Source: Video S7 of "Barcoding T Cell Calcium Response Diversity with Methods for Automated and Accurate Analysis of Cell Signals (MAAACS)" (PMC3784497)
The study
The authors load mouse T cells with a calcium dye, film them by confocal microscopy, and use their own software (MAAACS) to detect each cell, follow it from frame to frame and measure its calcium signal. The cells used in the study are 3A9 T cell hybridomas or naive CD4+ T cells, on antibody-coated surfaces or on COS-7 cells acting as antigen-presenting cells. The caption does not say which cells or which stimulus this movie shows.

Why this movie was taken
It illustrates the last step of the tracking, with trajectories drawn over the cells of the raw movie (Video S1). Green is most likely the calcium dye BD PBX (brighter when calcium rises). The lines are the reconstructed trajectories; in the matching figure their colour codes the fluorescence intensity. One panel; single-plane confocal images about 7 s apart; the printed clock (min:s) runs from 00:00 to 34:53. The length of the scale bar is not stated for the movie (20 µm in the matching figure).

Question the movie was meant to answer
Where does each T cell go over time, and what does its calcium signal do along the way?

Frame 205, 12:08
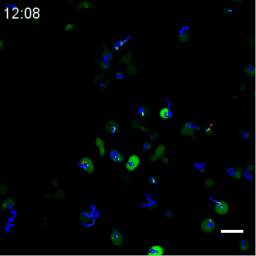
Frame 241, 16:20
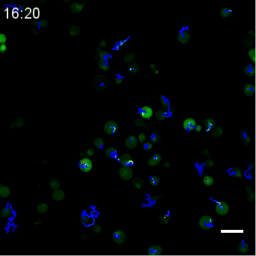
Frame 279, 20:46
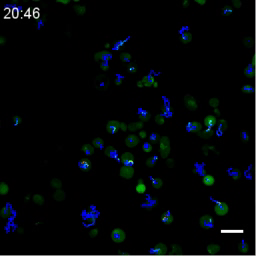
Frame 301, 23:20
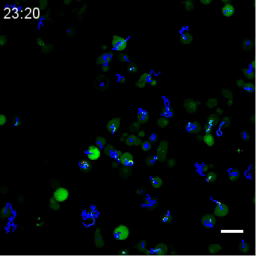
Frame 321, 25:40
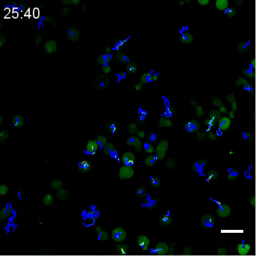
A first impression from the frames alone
Touching cells seem to take turns: the upper rises, then the lower. Frames: the upper cell is bright at 12:08 while the lower is almost invisible, and the lower is up by 12:57. The upper is raised at 21:49-23:20 while the lower fades nearly to nothing, and the lower is bright at 23:55. The upper is bright at 29:52 with the lower very dim, and the lower is bright at 30:48. In three episodes the same order recurs with a lag of about a minute or less. The notes tested for simultaneous firing and did not look for alternation. Between episodes (about 14-20 min) both are moderately visible with no clear alternation. Inference: the cells might compete for one antigen-presenting surface, exchange a delayed paracrine signal such as ATP, or press each other in and out of the focal plane. Three episodes on sparse sampling could also be chance.

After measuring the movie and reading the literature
Touching T cells: one brightens, then the other
In one touching pair of T cells, four of five calcium rises in the upper cell (frames 191-400) were followed 21 to 49 seconds later by a rise in the lower cell, but a second tracker over a longer stretch found only three of eight, the other touching pairs that could be tested did not show it, and signalling between the two cells is not shown.

What cannot be tested comes first: there is no second recording, no z-stack, no ratiometric dye and no blocker, and the one population test available came out negative. Pooled over 22 touching pairs, 20 of 102 rises were followed against 16.5 expected, p = 0.18.

T cells resting on antigen-presenting cells fire repeated calcium pulses. The first reader saw two touching cells that seemed to take turns. I measured both in the raw movie.

The sequence is there in frames 191-400. The upper cell rises at 204, 288, 300, 324 and 354; the lower at 210, 291, 306 and 361, and also at 245 and 386 without the upper. Four of five upper rises are followed within 21-49 s. For this pair alone a circular shift gives p = 0.01-0.04 and the lagged correlation peaks at 35 s, r = 0.35, surviving removal of any one episode. But the window and the pair were chosen after the event. A second tracker over the whole overlap, frames 147-400, finds 3 of 8, p = 0.20, and a correlation of 0.09, about the median of distant pairs.

The lower cell starts to dim before or together with the upper's rise in all four followed episodes, about ten frames before it in the last. So the upper's firing does not explain the darkening there. In episode 1 the dimming may be optical. Figure 2A shows that moment: in transmitted light the lower cell is in place, dark-rimmed with a bright centre and no green. Several other refractile cells are nearly black in fluorescence, but one (x155, y137) reads 43-53, so this sign is not decisive. In later dips the outline partly stays and the hot spot fades less than the rim, so a true calcium fall is possible. The whole field did not change focus.

Other touching pairs gave little support, though few fire often enough: 0 of 6 directed tests with at least three rises in both cells met the criterion, and the highest of 10 correlations was 0.16. Among distant pairs, 14 of 974 met the criterion.

My reading is two self-timed oscillators with chance order, made striking by dimming of the lower cell (70%). Upper-to-lower signalling (15%) and contact exchange (10%) stay open and untested. The paper reports oscillations but no pair timing in the passages and figures I read. PMC7084896 reports the same kind of single-cell oscillation. Only the order in this one pair is new.

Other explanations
A. Real upper-to-lower coupling with a 20-50 s delay (ATP, contact, mechanical): about 15%. For: 4 of 5 order in frames 191-400, r = 0.35; the cells closed from 14.4 to 10.7 px between frames 204 and 208, just before the first lower rise. Against: 3 of 8 and r = 0.09 over the whole overlap with the second tracker; one unanswered upper rise; two lower rises with no upper rise before them; no pooled excess over touching pairs (p = 0.18); best correlation among the 10 directed touching tests 0.16. Mechanism untested.
B. Exchange in which the lower cell's loss of contact precedes the upper's rise, and its re-landing gives the lower rise: about 10%. For: lower dip -> upper rise -> lower rise in three of four followed episodes, simultaneous in the other. Against: dip-to-rise delay varies from 0-1 to 9-13 frames; no z data; untested.
C. Pure focus change with no calcium rise: about 5%. Against: three of four peaks reach 245-372 versus an in-plane level of 100-130.
D. Whole-field focus, laser or display change: excluded; median field ratio across six dips 0.97-1.05.

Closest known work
Nearest that I opened: PMC3784497, the source paper (same recording): reports per-cell calcium oscillations on APC and focus loss. PMC7084896 (opened, passages): ratiometric oscillations in 13 of 17 T cells conjugated to a B cell, more often than in lone cells; same kind of single-cell oscillation; nothing on neighbouring T cells in the passages read. What is left as new: only the order of rises in this one pair.
Openings only, not opened: PMC10641176 (multiple-oscillator mechanism of antigen-induced oscillations in Jurkat cells; explains autonomous oscillation), PMC7279457 (review of connexins at the immune synapse; a possible coupling route), PMC5747518 (intermittent calcium signals without antigen, linked to pauses in motility).
Six searches returned no paper whose opening reports turn-taking between touching T cells; this covers only titles and abstracts of open papers.

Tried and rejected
Whole-field focus or laser drift: rejected. Repeated frames: only title frames 1-100 are static. Saturation: affects upper-cell peak heights; onsets are on the unclipped rise. Generality: no excess in 22 touching pairs. The first population pipeline did not recover the target pair, so it was replaced by disc traces, which contain it but score it only 3 of 8, p = 0.20. A general dip before rises was examined and dropped: mean 0.85 of local level 4 frames before 230 rises, but onset selection favours low values before a rise; any dip came before 43 of 165 rises (26%) against 20% at random times, and dips with unchanged area before 14 of 165 (8.5%) against 8.7%. Edge sharpness was too noisy to separate focus from calcium.

